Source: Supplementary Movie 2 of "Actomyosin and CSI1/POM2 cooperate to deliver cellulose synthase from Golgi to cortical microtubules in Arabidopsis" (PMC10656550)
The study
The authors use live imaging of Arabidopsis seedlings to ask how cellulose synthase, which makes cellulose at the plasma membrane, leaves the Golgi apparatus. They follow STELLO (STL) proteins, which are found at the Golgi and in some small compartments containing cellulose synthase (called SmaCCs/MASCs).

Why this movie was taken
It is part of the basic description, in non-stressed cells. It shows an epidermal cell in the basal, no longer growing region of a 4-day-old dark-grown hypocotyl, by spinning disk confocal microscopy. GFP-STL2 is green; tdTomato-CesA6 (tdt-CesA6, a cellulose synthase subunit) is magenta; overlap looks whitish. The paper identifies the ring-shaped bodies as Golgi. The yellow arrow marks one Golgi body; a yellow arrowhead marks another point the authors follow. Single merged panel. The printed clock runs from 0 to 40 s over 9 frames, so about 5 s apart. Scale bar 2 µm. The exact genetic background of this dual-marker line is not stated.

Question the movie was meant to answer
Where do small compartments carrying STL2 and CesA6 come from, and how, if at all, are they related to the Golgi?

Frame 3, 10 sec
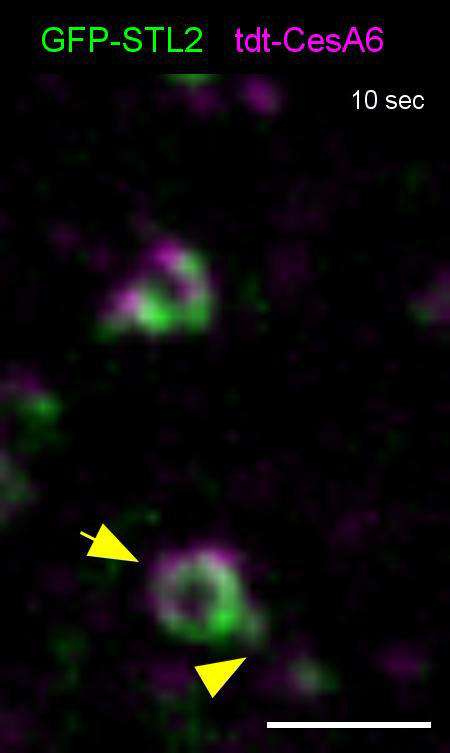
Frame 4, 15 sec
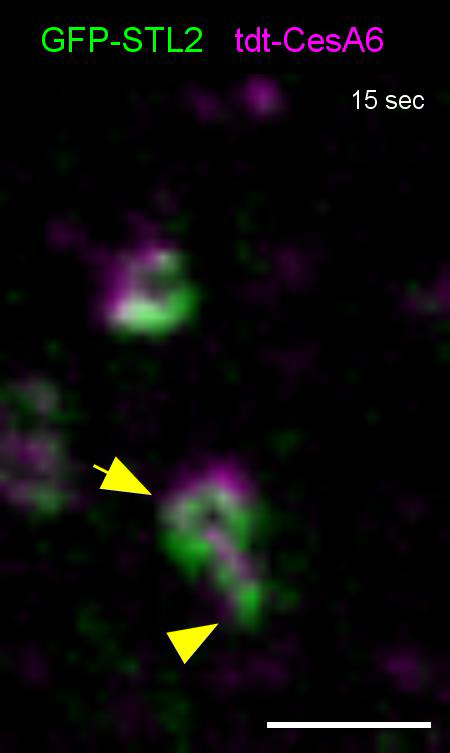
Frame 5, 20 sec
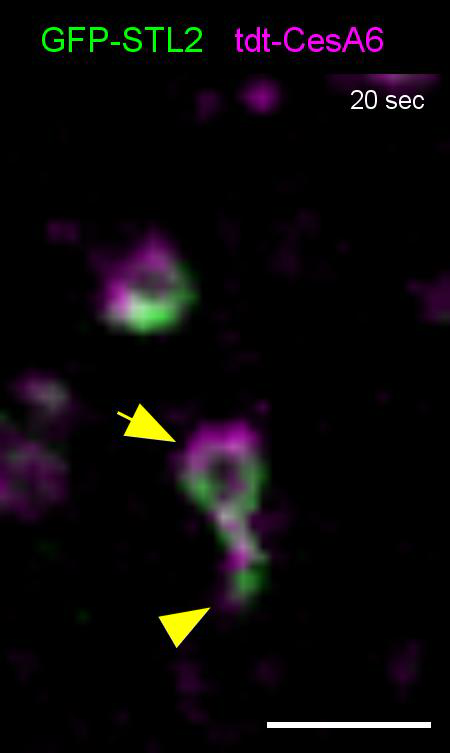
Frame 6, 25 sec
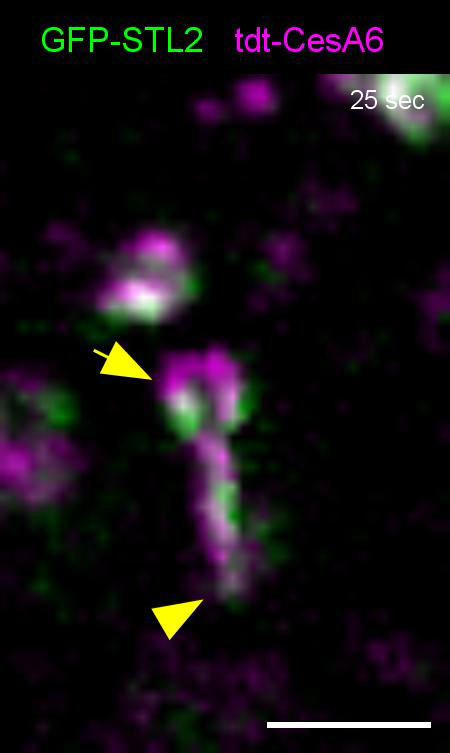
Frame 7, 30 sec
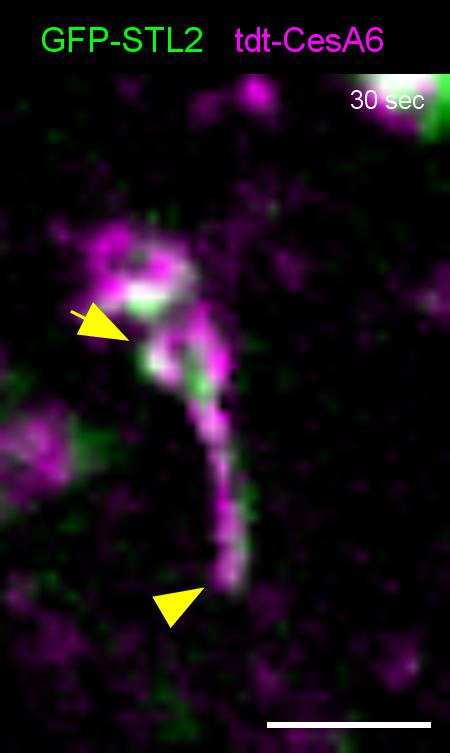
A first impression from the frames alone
The tip stays held before, during and after the break, as if anchored at a fixed cortical site. The frames show the Golgi travelling nearly 6 µm from 10 to 40 s while the tip moves less than 1 µm, with no clear recoil away from the Golgi after the break. A passive membrane tail would follow or retract, so I infer an anchor that formed before the tubule and outlasts it. Part of the slow creep may be shared drift, since the stationary CesA6 spot and the neighbouring Golgi shift slightly the same way. The notes suggest cytoskeletal anchoring, but this movie has no label for it. The anchor could choose where the compartment is left.

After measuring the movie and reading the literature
Golgi tail tip stays while the Golgi leaves
In one filmed event a Golgi body travels about 6 micrometres while the end of the membrane tail it trails shifts only about 0.7 micrometres and stays behind as a small compartment, which the source paper already explains as anchoring to cortical microtubules.

In this one event a Golgi body moves up the cell and draws out a thin tail carrying STL2 and CesA6. The far end barely moves. Between 10 and 40 s the Golgi covers about 5.9 µm and the tip about 0.74 µm. A stationary CesA6 spot moves at most about 0.08 µm from 5 to 35 s, so drift is not the cause. After the break, the remnant is a compact spot within about 0.2 µm of the old tip.

The tip is not fixed throughout. About two thirds of its shift comes by 20 s, as the tail emerges, and the freed spot still creeps about 0.13 µm afterwards. At 10 s there is only a bump on the Golgi rim, so an anchor that precedes the tail is not shown here.

This movie cannot identify the anchor: it has no label for microtubules, actin or CSI1. I also found no test of tail holding with microtubules removed; oryzalin was used for another question. The mechanism therefore rests on other cells. In Movie 7 the tip slides, then stays beside microtubule signal until after rupture. In Movie 11 one tip is on CSI1 from the start and a second slides until it meets CSI1. In a csi1-3 cell the tip holds for about 8 s and then snaps back about 3.3 µm in 2 s. Holding through rupture is seen in 3 of 5 other movies; the two others were chosen by the authors to show retraction.

The paper's counts are stronger. None of 47 CSI1-positive tips retracted, while all 13 CSI1-negative and all 35 csi1-3 tips did. Yet 19 of 71 tails with a microtubule label let go, and csi1-3 tips hold briefly, so CSI1 strengthens an attachment that something else may start, as the authors say. Tip displacement is not changed in xi3KO or PBP-treated cells, which separates holding from pulling.

The paper states the result fully: Fig. 1j,k shows this same event, and Fig. 6 draws the anchor model. Nothing biological is left as new.

One caution: the figure's time labels and the longer kymograph suggest, by eye, that frames are omitted from the movie, so early speeds should not be taken from its clock.

The observation is real. The anchor is well supported across the paper, but a fixed, pre-formed site is not shown in this movie.

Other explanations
1. Shared drift makes the creep or hides motion. Against: stationary spot moves at most about 0.08 µm. <0.03.
2. Passive tail held by viscous drag. For: 9 frames only, 5 s apart; a csi1-3 tip also lingers about 8 s. Against: free tips retract by micrometres in one step, whereas this tip moves 0.15 µm across rupture. About 0.04.
3. Anchor mainly something other than a microtubule (ER, plasma membrane/exocyst, actin). For: none of these is labelled here; tails start without CSI1, and the authors allow an unknown microtubule-located initiator. Against: the CSI1 counts. About 0.08 as main anchor; not excluded as helper.
4. The late spot is an unrelated compartment already there. Against: position within about 0.2 µm, both labels match, continuous kymograph line. About 0.03.
Omitted frames or a wrong clock would affect rates only and are not a rival for the position result.

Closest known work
PMC10656550 (opened): the nearest, same event, same anchor, quantified and tested with csi1-3. What is left as new: only a per-frame tip track, a drift check and the note on the clock; no new biology.
PMC5853478 (opened, passages): plant Golgi tethered to the ER, tested with optical tweezers; shares a tether under pull, but no cellulose synthase tail is left behind.
PMC10998583 (opened, passages): tension-driven tail fission of mitochondria in animal cells; similar mechanics, different organelle.
PMC5665954 (abstract only): KIF20A anchors RAB6 on animal Golgi and couples fission to myosin II; different machinery.
PMC4906169 (abstract only): STELLO proteins at the Golgi; no tails in the abstract.

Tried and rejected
Shared drift as the source of the creep: rejected. Authors' arrowheads as evidence of stillness: not used, since they are identical overlays in several frames. First stationary-spot window caught a Golgi in frame 9 and was tightened. Automatic tip edges failed in some frames of Movies 5 and 7 (for example Movie 5 at 24 s, threshold 70, and Movie 7 at 10 s), so Movie 5 is judged by eye; Movie 11 was not tracked. Searches found no other paper reporting this mechanism; they cover only openly licensed titles and abstracts.

